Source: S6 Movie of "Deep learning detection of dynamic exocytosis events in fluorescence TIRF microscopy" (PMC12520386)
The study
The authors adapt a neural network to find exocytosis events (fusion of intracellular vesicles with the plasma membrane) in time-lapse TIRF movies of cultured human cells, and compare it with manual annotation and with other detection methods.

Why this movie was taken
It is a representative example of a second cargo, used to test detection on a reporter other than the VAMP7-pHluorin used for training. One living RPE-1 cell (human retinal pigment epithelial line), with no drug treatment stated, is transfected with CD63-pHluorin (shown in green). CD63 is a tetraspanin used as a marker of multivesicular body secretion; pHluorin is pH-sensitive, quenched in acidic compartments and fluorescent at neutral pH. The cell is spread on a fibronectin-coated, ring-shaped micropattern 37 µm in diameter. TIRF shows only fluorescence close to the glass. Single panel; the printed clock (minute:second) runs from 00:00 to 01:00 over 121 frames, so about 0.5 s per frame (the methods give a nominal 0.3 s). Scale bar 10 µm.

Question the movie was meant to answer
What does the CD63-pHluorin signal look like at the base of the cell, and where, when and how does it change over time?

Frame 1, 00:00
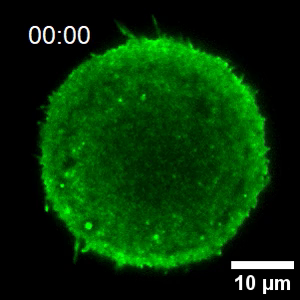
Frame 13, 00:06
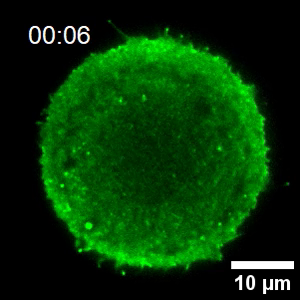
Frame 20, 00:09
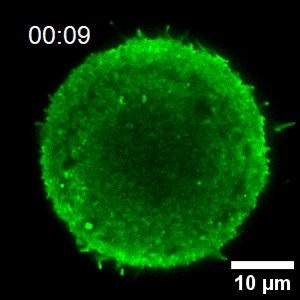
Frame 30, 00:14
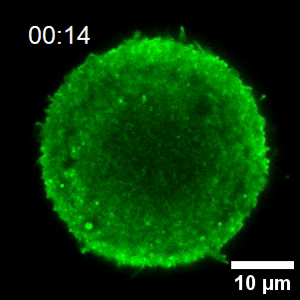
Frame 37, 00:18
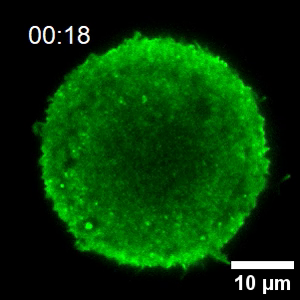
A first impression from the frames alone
Repeated CD63 fusions occur within about 3 µm of one long-lived CD63 punctum. Seen: the close-ups show a compact punctum in the same place in most sampled frames (00:00, 00:14, 00:17, 00:29, 00:34, 00:41, 00:54, 01:00). The left punctum reported at 00:27–00:29 and the small left dot reported at 00:51 fall on this position. They are therefore probably the same old structure and not new arrivals, which corrects my earlier notes. Events at 00:00, 00:23, 00:28 and 00:50 lie roughly 1–3 µm from it, and those of 00:28 and 00:50 are about 1 µm apart. The punctum also looks brightest while the two nearest events are fading. Inference: it could mark a docking or recycling site, such as a tetraspanin domain, adhesion or clathrin structure, and it could capture some of the CD63 released beside it. Chance is a real alternative, because there are few events and several fixed puncta.

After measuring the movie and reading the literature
Fusions near one fixed CD63 spot: probably chance
In one cell, a fixed bright CD63 spot lies within 3 micrometres of 4 of 15 vesicle fusions in one minute, but the cell has 62 such spots and the fusions are no closer to them than randomly placed points, so no special fusion or capture site is shown.

The tests that would decide cause (a second CD63 cell, a longer movie, a clathrin, adhesion or SNARE marker) are not available; what follows is one cell for one minute.

The first reader saw correctly that a compact CD63-pHluorin spot, between the dim centre and lower rim, stays put while vesicles fuse around it. It is present in 121 of 121 frames with sub-pixel jitter, and the small 'left dot' beside later fusions is this old spot. Four bursts with spreading halos lie 1.1 to 2.5 µm from it; three have visible onsets, and the two at 00:28 and 00:50 are 1.0 µm apart.

The link between them is not shown. The cell carries 62 persistent spots; this one is eleventh in contrast. Four of 15 spreading fusions within 3 µm would be surprising had this spot been named in advance (p=0.007); allowing for choice among 62 it is not (p=0.095, and 0.27 and 0.46 with looser lists of 22 and 43). Across the cell, fusions are as far from their nearest spot as rotated events, 1.77 against 1.76 µm. A scan for hot spots anywhere gives p=0.40. Attraction of 60% of events within 1 µm would nearly always have been detected; looser 2-µm attraction often would not.

Nor is the spot shown to be a sink. Its brightest spell, frames 31-37, precedes the 00:23 fusion. It did rise after the closest fusion, more than equally distant positions and most other spots, and stayed up for at least about 7 s, but within its own fluctuations, and it did not rise clearly after the other two testable fusions. One of three is a lead, not evidence of capture.

The paper has no other CD63 movie. In one annotated VAMP7 movie (about 554 events), spots with four or more fusions within 3 µm turn up in 9 of 16 one-minute windows; the maximum averages 3.9 against 3.5 by chance, and 11.8% against 9.9% of events fall within 0.5 µm of a spot. Fusions there are somewhat closer to one another than a smooth density predicts. These small excesses go against pure chance in that cell, but do not single out fixed spots as a cause.

The authors already treat constant spots as 'docked vesicles', a separate class; no test of association appears in the passages and figures examined. I put chance proximity at about 80%. What the spot is (docked vesicle, membrane domain or deposit beneath the cell) is untested.

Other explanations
(1) A fusion-prone patch with the punctum as bystander (about 11%). For: f56 and f102 1.02 µm apart; 11 of 15 events in the lower half, which would make the excess regional, not punctum-specific; S2 event-event spacing 0.64 against 0.76 µm (null minimum 0.69). Against: CD63 event-event spacing p=0.10, pairs p=0.13, scan p=0.40; S2 circles may include split duplicates.
(2) The punctum is a docking or recycling site (about 5%). For: 4 of 15 within 3 µm, uncorrected p=0.007. Against: not significant after choice among 62; events 1.1-2.5 µm away; the other puncta show no attraction.
(3) The punctum captures released CD63 (about 3%). For: rise after the nearest event f56 (+10), 2.3 SD above other puncta (-1.0±4.8) and well above same-distance positions (0.4±1.9), so patch overlap does not explain it; it lasted at least about 7 s. Against: 1 of 3 testable events; within the punctum's own fluctuations; not lasting in the 10-frame window; the largest brightening has no fusion within 3 µm at its onset (the f12 event, 3.3 µm away, is 13 frames earlier and gave only +1.7).
(4) Artefact such as drift, splicing or saturation (about 1%). Against: jitter 0.4 px, steady frame differences, 0.7% saturated pixels including text.

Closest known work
Nearest opened: PMC12520386 (the source): same movie; constant spots and fusions are separate classes; association not tested in the passages read. PMC5839777 (Verweij 2018, keyword passages opened): same kind of assay, CD63-pHluorin fusion in TIRF, with events projected over 60 s in HeLa; no fixed-spot association in the passages read. PMC7190671 (keyword passages opened): pHluorin-CD63 puncta outside cells are exosome deposits, and putative MVB fusion precedes adhesion formation; another possible identity for fixed puncta, but not repeated fusion beside one. PMC3423385 (not opened, title and opening only): GLUT4 fusion sites correlate with microtubules. PMC11605659 (not opened, opening only): localisation and exocytosis of CD63 compartments in beta cells. Left as new: nothing established; only a negative distance test in 1 cell.

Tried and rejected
Three event-strictness levels: the excess at this punctum weakens as events are added. Only the 40 stronger puncta: 2.21 vs 2.25 µm, p=0.47. Hot-spot scan independent of puncta: p=0.40 and 0.29. Step tests in 5- and 10-frame windows against 61 other puncta and same-distance positions. The detector gave 93 positive against 14 negative peaks above Z=5 and recovered all four named events. Limits: the rotation null ignores the lower-half excess (11 of 15); events were classed by an automatic spreading rule; 8-bit compressed video; f1 has no pre-frame, so capture after it is untestable. Dropping f1 from the count was not rerun. Two searches for the group's own work on lysosomal exocytosis organisation did not return it, so it is not cited as tested.

